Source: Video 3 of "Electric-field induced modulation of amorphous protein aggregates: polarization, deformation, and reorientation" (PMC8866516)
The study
The authors make micron-sized amorphous aggregates of hen egg-white lysozyme by reducing its disulfide bonds with dithiothreitol (DTT), then use optical microscopy and light scattering to test how a weak alternating electric field affects the ready-made aggregates. There are no cells.

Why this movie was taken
It is one of three movies of samples differing in total protein concentration. From the text it should be the 0.4 mg/ml sample (the others are 4 and 1 mg/ml), but the file carries no label, so this is not certain. The sample is in 20 mM DTT, pH 7.0, at room temperature, between two transparent ITO-coated glass electrodes 1 mm apart; the field is 100 Hz, 5 V/mm. The inverted polarized-light microscope is focused just above the lower plate, so material may lie in or out of focus. Single colour panel, no fluorescent marker. No clock or scale bar is visible in the frames seen; frame interval, scale and whether the field is on throughout are not given.

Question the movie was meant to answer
Do aggregates at this protein concentration change in position, shape, orientation or grouping during exposure to the field, and if so how?

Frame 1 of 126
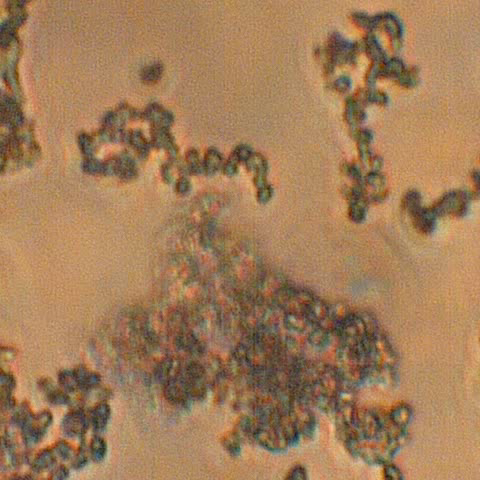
Here there are no cells, only lysozyme that has lost its native fold. DTT reduces the four disulfide bonds that brace the protein; from other work, the loosened chains expose hydrophobic segments and stick together into amorphous particles. Lysozyme is strongly basic, so at pH 7 these particles probably carry net positive charge with a counterion cloud, and attraction between their surfaces has to outweigh that repulsion.

The aggregates are already assembled: rounded, bead-like subunits of similar size join into crooked, branched chains and open loops, while one large central cluster packs many beads together. Such open branching suggests that beads bonded where they met and did not fuse or rearrange into compact drops. The central cluster is sharp along one flank and blurred elsewhere, so it probably extends above the focal plane, though movement could also smear it. Only one isolated particle stands out, so most visible protein is in clusters.

The experiment asks whether a weak 100 Hz field can move, turn, reshape or regroup these aggregates. Alternation should largely cancel net electrophoretic drift, leaving polarization, oscillation or fluid flow as possible drivers. With plate electrodes, the field probably runs along the viewing axis. The chains share no obvious orientation, but one frame cannot show motion or whether the field is on.

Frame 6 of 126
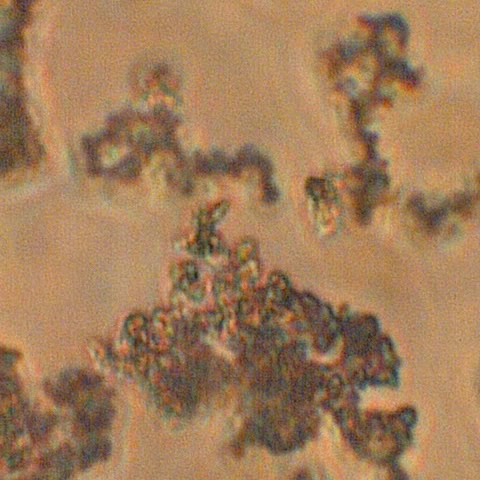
The settled aggregates keep their architecture, while two small clusters arrive among them and then come to rest. The bead chains and open loops all lose sharpness together but stay in the same arrangement, so the focal plane has shifted, probably upward. Beads in the formerly blurred part of the central cluster are now resolved, which supports the earlier idea that this aggregate stands taller than the chains.

The newcomers first appear smeared, then shift in roughly the same direction. One stops between the isolated particle and the looped chain, the other beside the lower end of the branched chain, and afterward both hold position relative to their neighbours. Suspended clusters carried by local flow and then caught on other protein or stalled would explain this, but that is a guess. Their overlap with neighbours may be only in projection, so bonding is not shown. Nothing yet ties the movement to the field, and the settled chains show no shared rotation or realignment.

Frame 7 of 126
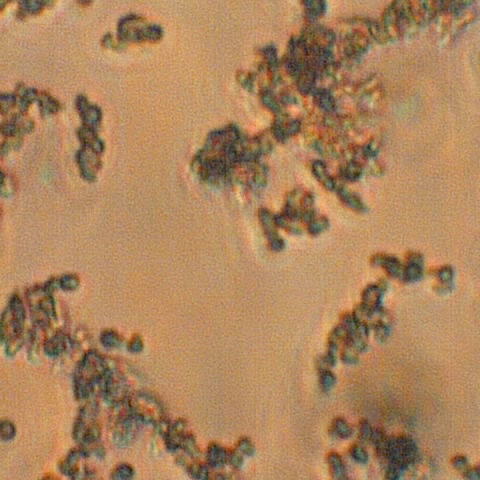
The lysozyme aggregates seen so far have not regrouped. The movie now shows a different population, because no chain, loop or cluster can be matched across this single frame step. Breaking up the large central cluster and building these new ones would require many bonds to break and re-form at once, with no intermediates, so a move of the stage or a cut is far likelier. The two newcomers can no longer be followed, so whether they stayed attached is unknown.

The new aggregates follow the same building plan: rounded beads of similar size joined into short crooked chains and irregular clumps, with a few pairs and single beads. This supports bead-by-bead sticking without fusion as a general habit of the reduced protein. Dense clumps sit beside blurred material, so some protein probably lies above the focal plane. The chains point in various directions, giving no clear sign of field alignment, and this frame becomes the new baseline for judging movement.

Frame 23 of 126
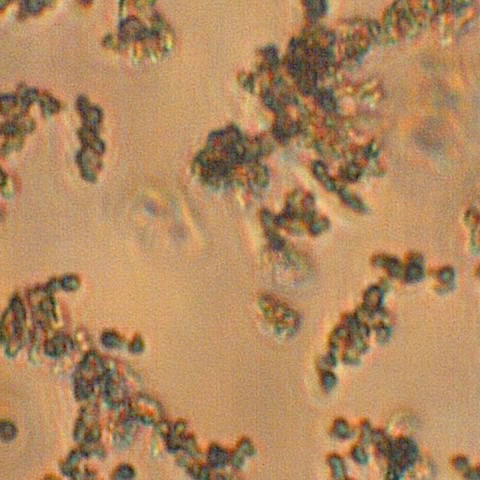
Lysozyme clusters still in suspension are sinking onto a layer of aggregates that is already stationary. One cluster appears as a faint blur below the central mass, drifts toward the open gap beside the branched chain, and sharpens into distinct beads while slowing. With focus just above the lower plate, this is what settling under gravity would produce. A second blurred cluster now overlaps the lower clump in projection, and others hover beside the central mass and near its far flank, still high.

The small upper cluster gains a neighbour that drifts over it and comes into focus against it, enlarging the group by deposition; contact is likely, bonding unproven. This makes settling from above a better reading than my earlier idea of newcomers simply carried in by flow, though the shared sideways drift still suggests weak flow.

The resting chains keep their positions, shapes and orientations, probably held by adhesion to the plate. So far, nothing requires a field effect.

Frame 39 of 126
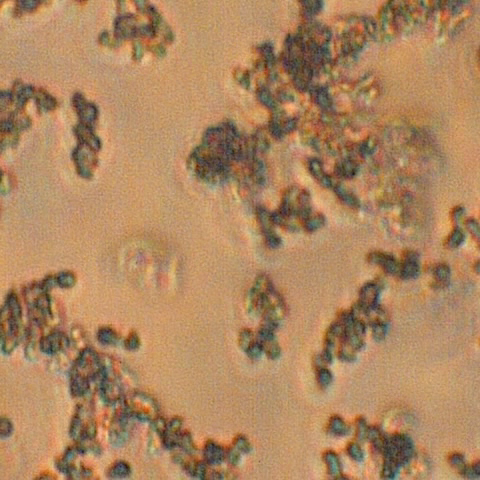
Suspended lysozyme clusters keep sinking and drifting past a layer of aggregates that does not move, and two of them meet. The leading cluster turns, resolves into distinct beads and nearly stops beyond the lower clump. The blurred follower leaves that clump, so it was passing overhead and not attached. It then sharpens and closes on the leader until the two touch in projection. The leader probably stalls in slow fluid or adhesion near the plate while the higher follower still moves, so settling plus flow could group them without field-induced attraction; bonding is unproven.

A large cluster beside the central mass comes partly into view as a bead-textured cloud, overlapping its flank but still high. It and the blurred cluster across the gap drift roughly the same way, which strengthens the case for weak flow. The resting chains keep their shapes and orientations; their small common shift reverses from frame to frame without building up, so it is shake of the stage or camera and not transport of the protein.

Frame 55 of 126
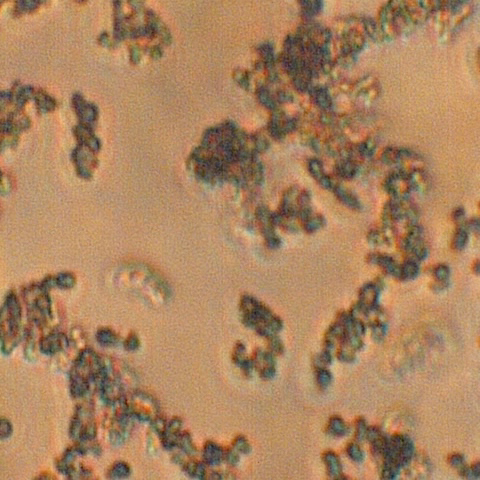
The largest suspended lysozyme cluster has settled onto the stationary layer, and it closes a gap there. The bead-textured cloud beside the central mass sinks into focus as a crooked column of beads, its sideways drift fading as it sharpens. It now spans from near the central mass's flank to the short chain above the branched one, so deposition alone can make a larger network; contact looks likely, bonding remains unproven.

The pair in the gap stays together. Its follower resolves into a compact double row of beads, and the two shift slowly in the same direction, touching on one side while an opening widens on the other. That hinge-like motion suggests a real, probably flexible contact, and shows the leader is not yet firmly held.

The cluster across the gap partly sharpens as an elongated body, and another faint one appears beyond the branched chain, so supply from above continues. Most resting chains keep their shapes and show no shared alignment, so settling with weak flow still suffices.

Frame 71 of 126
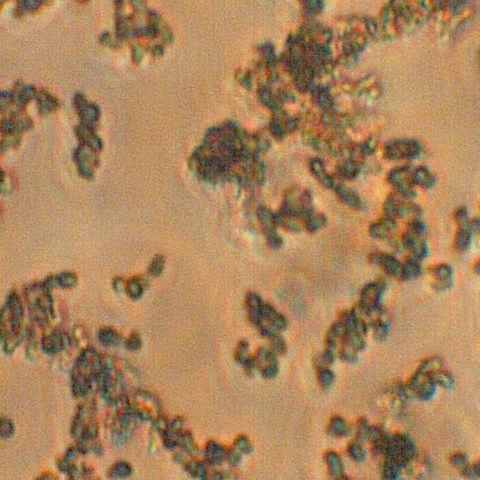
Two more lysozyme clusters sink toward the stationary layer, and one tumbles as it comes into focus. The elongated cluster across the gap sharpens with little sideways travel, appears foreshortened into a compact group midway, then reopens as a short bent string of beads pointing in a different direction. Probably one end was tilted toward the viewer before the cluster lay flatter. Brownian rotation, shear or plate contact could turn it, and internal bending may contribute.

The faint cluster beyond the branched chain drifts toward the dense clump below while sinking. Its far end is now sharp and its near end still blurred, so it lies tilted and bonding to the clump is unproven.

The crooked column resolves into distinct beads, and the hinged pair keeps its shape and almost stops, probably now held near the plate. Another faint shadow drifts toward that pair, so supply continues. The newcomers share no clear orientation, and settled chains keep theirs; field-driven realignment remains unsupported.

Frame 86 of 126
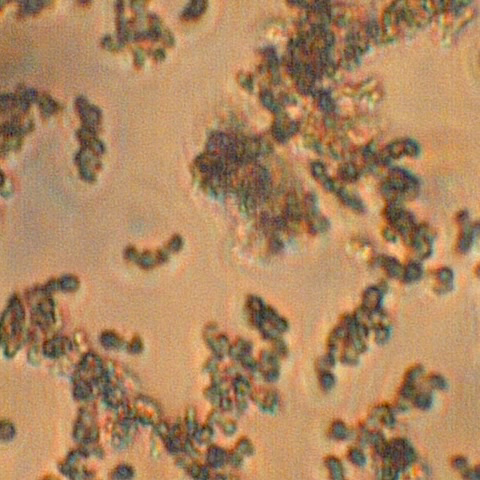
Sedimentation is now joining separate aggregates into a wider network. A broad lysozyme cluster arrives as a blur over the leader of the hinged pair, then sharpens into beads that fill the gap between the pair and the long chain toward the lower clump of loops. The pair barely shifts under this load, which supports its being held near the plate. The tilted cluster also comes into focus along its length and now reaches the dense clump; contact is likely, bonding unproven.

A larger cloud passes over the upper aggregate, then blurred material covers the central mass and its neighbouring clump, probably the same cluster, still above focus and slowing. As the cloud arrives, the crooked column beside the upper aggregate changes shape within one frame step: its separate top piece becomes a curved arm and its beads rearrange, while the short chain at its foot stays put. Parts of this recent deposit were therefore still mobile; a nudge from passing or landing protein is one possible cause.

The short bent string is also mobile at first. It moves toward the central mass, swings into a foreshortened line, reopens as a shallow arc and then holds still to the end of the interval, so it has probably caught on the plate. Change per frame is several times larger than before and then nearly stops, so supply comes in bursts or the recording interval is uneven. Other resting chains keep their orientations, still giving no evidence of field alignment.

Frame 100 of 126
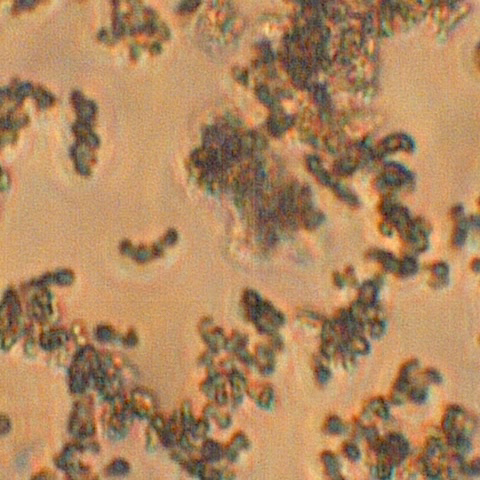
Suspended lysozyme keeps settling, and more of it now lands on existing aggregates, so the deposit thickens as well as spreads. A hazy cluster reaches the branched chain from its outer side, drifts across it and sharpens into extra beads along its lower edge, while one end stays blurred on the far side and probably still sits higher. The chain underneath keeps its position and axis, so it is probably anchored. A small fragment also comes into focus as a bead pair in the gap above it.

A larger cluster sinks beside the dense clump below and quickly resolves into a curved group of beads, apparently touching it; bonding is unproven. The upper aggregate gains a bead-textured flank, and another cloud appears beside it, still above focus.

The bent string keeps its arc and its place relative to its neighbours to within a small fraction of a bead, which supports its being caught on the plate. Material over the central mass remains blurred, perhaps resting on protein that keeps it above focus. The slight common shift reverses between frames and is shake of the view, and no shared rotation or field alignment appears.

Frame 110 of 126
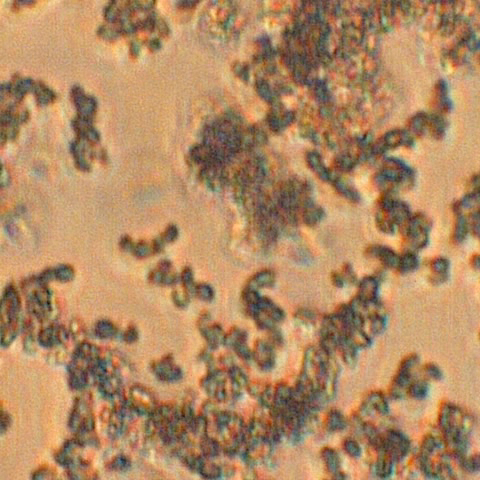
More protein is deposited per recorded frame than in any earlier stretch, and the lysozyme layer is now joining into a longer, probably continuous network; whether settling itself is faster is unclear, because the recording interval may be uneven. A large cluster first shows as haze in the gap beyond the hinged pair, then resolves into dense beads. With further material it appears to bridge the long chain, the broad cluster beside the pair and the near end of the branched chain, leaving a narrow gap to the dense clump on the far side. Contact in depth and bonding remain unproven.

Smaller pieces also arrive: a bead string below the arc, a compact clump in open space, and a hooked chain against the pair's upper end. These appear almost at once, so their descent is inferred, not seen. Near the central mass, an elongated fragment arrives just off the end of the curved chain and soon seems continuous with it.

The arc and most older aggregates hold still amid these arrivals, supporting their anchorage. Some newcomers land in open gaps and point in varied directions, so settling with local drift still suffices, without field-driven attraction or alignment. Blurred clouds show that supply continues.

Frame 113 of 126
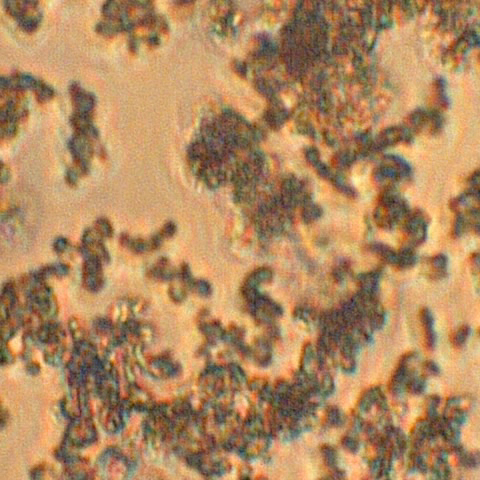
Sedimentation is now filling the last open spaces between anchored lysozyme aggregates. A column of beads with one side bead lands between the arc and the arm of the lower clump of loops, narrowing that gap to about a bead's width. A broader cluster covers the nearby bead pair and reaches the compact clump that landed alone in open space, apparently tying it to the network. Its streaked, blurred beads suggest that part of it rests above focus on older protein; bonding is unproven. Both appear within one frame step, so their descent is inferred.

A short rod gives more direct evidence: it arrives bright in open space, then one step later is dark and sharp in nearly the same place but leaning the opposite way. If it is the same particle, it sank through focus and turned as it landed. Haze below the central mass also thickens, so supply continues.

The arc and neighbouring chains keep their shapes amid these arrivals. The column and rod end up roughly parallel, but other newcomers do not, so field alignment remains unsupported.

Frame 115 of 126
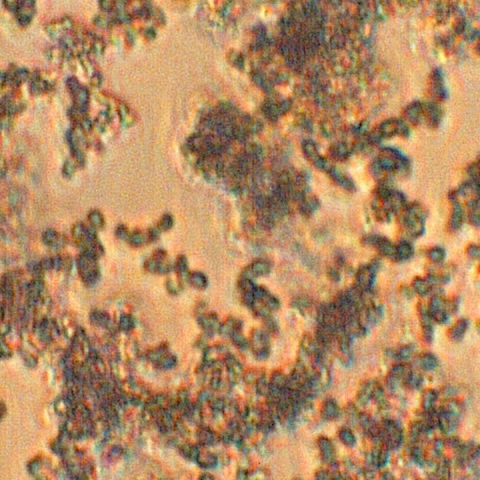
Lysozyme keeps building up on aggregates that are already anchored, and the newest clusters attach at their flanks. After one nearly static frame step, several arrive together. A bead group lies against the short rod and reaches toward the single bead above it, while the clump below gains extra beads. Across the open space, blurred, bead-textured material appears at the upper end and side of a lone column, probably still above focus. Haze and denser texture at the field's edge suggest more supply. Contact is likely, bonding unproven.

Such bursts between nearly still frames suggest uneven recording intervals, so a rate of deposition cannot be read from them.

Beads throughout the resting layer now show pale centres and dark rims together, which indicates a focus change, not restructured protein. The streaks near the compact clump also fade, weakening its apparent link to the network. The rod, arc and chains keep their orientations apart from a slight common shift, so field alignment remains unsupported.

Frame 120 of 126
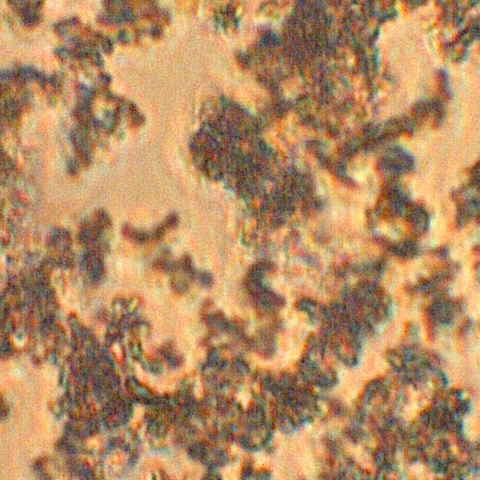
The lysozyme deposit now shows its thickness: thin chains lie on the plate, with a second tier of protein resting on or above them. The focus has climbed through it. The arc, the hinged pair and the branched chain blur together into smooth dark bands, which is defocus and not fusion of their beads. Meanwhile, the material beside the lone column, previously hazy, resolves in place into bead chains, confirming that it sat higher. Curved, bead-lined edges also sharpen on the bridging cluster and on the clumps across the open channel, so these aggregates stand taller than the chains.

Near the compact clump, the faded streaks return and sharpen into a crooked column running down to the network. The missing link was therefore probably only out of focus, though a new arrival is possible and bonding remains unproven.

Little else clearly lands, and the channel stays open. The anchored chains keep their arrangement apart from a small common drift, so field-driven turning or regrouping remains unsupported.

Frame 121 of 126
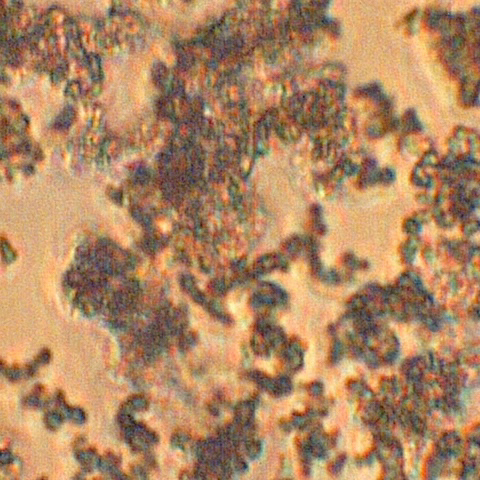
The lysozyme deposit stays intact while the view moves across it. The arc, the bead clump beside it, the large dense aggregate and the oblique chain beyond it all shift together by the same large distance, keeping their spacing and orientation. A stage move, not field-driven transport, explains this best, since anchored and tall aggregates would hardly travel equally. The beads of the arc and its neighbouring clump sharpen again, so focus has probably moved back down, supporting the view that their earlier blurring was defocus and not fusion.

Two local changes are not explained by the move. A short branched bead string now hangs from the far end of the oblique chain, where the gap looked empty before; it was probably newly deposited, though its descent was not seen and bonding is unproven. Streaked, partly blurred material beside the upper aggregate also spreads into part of the open gap there, probably more protein resting high, although the focus change could exaggerate it.

The newly exposed areas hold thick, uneven masses separated by clear channels, so the deposit extends well beyond the earlier view. The lone column and the compact clump's suspected link have left it and cannot be tested further.

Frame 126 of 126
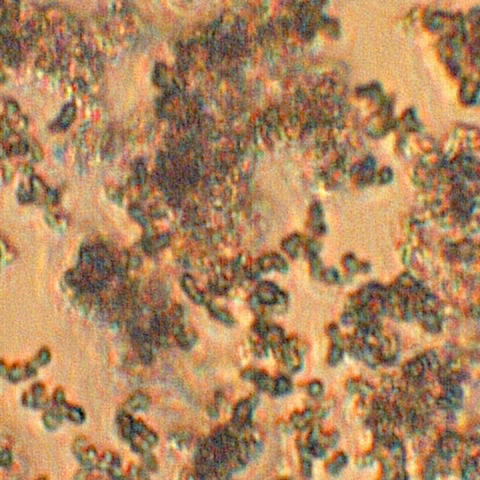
The deposit gains one more lysozyme cluster and otherwise holds still. After a static step, a hooked group of beads appears below the clump bordering the open channel, apparently touching it and narrowing the channel. It then keeps its place, so it probably settled and caught there, although its descent was not seen and bonding is unproven.

At the end, focus apparently drops toward the plate. The oblique chain, the crescent and the rod beneath it resolve into outlined beads or short segments, while the tall masses lose their sharp edges. The earlier descent I inferred was therefore partial at most. The newcomer's far end turns pale as the rest sharpens, so it probably lies tilted.

Anchored aggregates keep their shapes and orientations. Across the movie, grouping changes mainly by deposition, with settling and weak flow sufficient to explain it. Without a known field-off comparison, a subtle field effect cannot be excluded.

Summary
DTT-reduced lysozyme loses its disulfide braces; from other work, exposed hydrophobic segments then stick together. The ready-made aggregates here are chains, loops and clumps of similar-sized beads (frame 1). Frame 7 starts a new field, probably after a stage move or cut, so the main record runs from there.

Suspended clusters sharpen as they sink onto a stationary, probably plate-bound layer (frame 23). Two meet in a gap (frame 39), shift together about a hinge-like contact (frame 55) and hold still from about frame 58. A bent string swings, opens into an arc and stays put from frame 77. A recently settled crooked column changes shape in one step at frame 78. By frame 86, deposits bridge neighbouring aggregates, and by frames 110–120 a thick, apparently joined network has formed. Change per frame is small until frame 71, then comes in bursts separated by nearly still frames, so recording is probably uneven and rates cannot be judged. The view shifts at frame 121; one more cluster arrives by frame 126. Settling, weak flow and sticking suffice to explain most of this.

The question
Partly answered. Grouping clearly changes: aggregates accumulate and apparently join (compare frames 39, 86 and 115). Suspended or loosely held clusters change position and orientation, chiefly the hinged pair (frames 39–58) and the bent string (frames 59–77), whose shape may also change; the crooked column shows that even a recent deposit can rearrange. Older settled aggregates keep shape, place and orientation: a lone column stays within a few degrees and a fraction of a bead from frame 8 to 104, apart from shake of the whole view that reverses between frames. Newcomers show no shared alignment. The movie does not show that the field causes the grouping: the other two movies are not identified as field-off, field timing and frame interval are unknown, and sedimentation would look similar. Field-assisted sticking or motion along the viewing axis remains possible. Contact in depth and bonding are unproven. This field is more crowded than either other movie, so its assignment to the most dilute sample deserves caution, although settled fields need not reflect bulk concentration.

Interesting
1. Clusters may join through flexible contacts that later stiffen. The pair hinges at frames 39–55, then keeps its shape through frame 86, while the crooked column still rearranges at frame 78, after it had settled. Plate adhesion could equally stop the pair, and passing or landing protein could disturb the column, so confidence is moderate for mobile contacts and low for stiffening. Optical tweezers could bend fresh and aged pairs away from glass.

2. Beads stay distinct after contact, with no clear fusion; blurred bands at frame 120 resolve into beads again later. This suggests solid-like or gelled particles, unlike freely coalescing droplets. Confidence is moderate, since resolution is limited. Photobleaching labelled lysozyme and watching touching beads over hours would test it.

3. Clear channels persist between thick masses (frames 115–126), although some clusters land in open gaps. Protein may capture protein better than the plate does, or large clusters may simply settle unevenly. Confidence is low. Mapping landing sites in three dimensions against random deposition, on bare and passivated plates with the field on and off, would separate these.

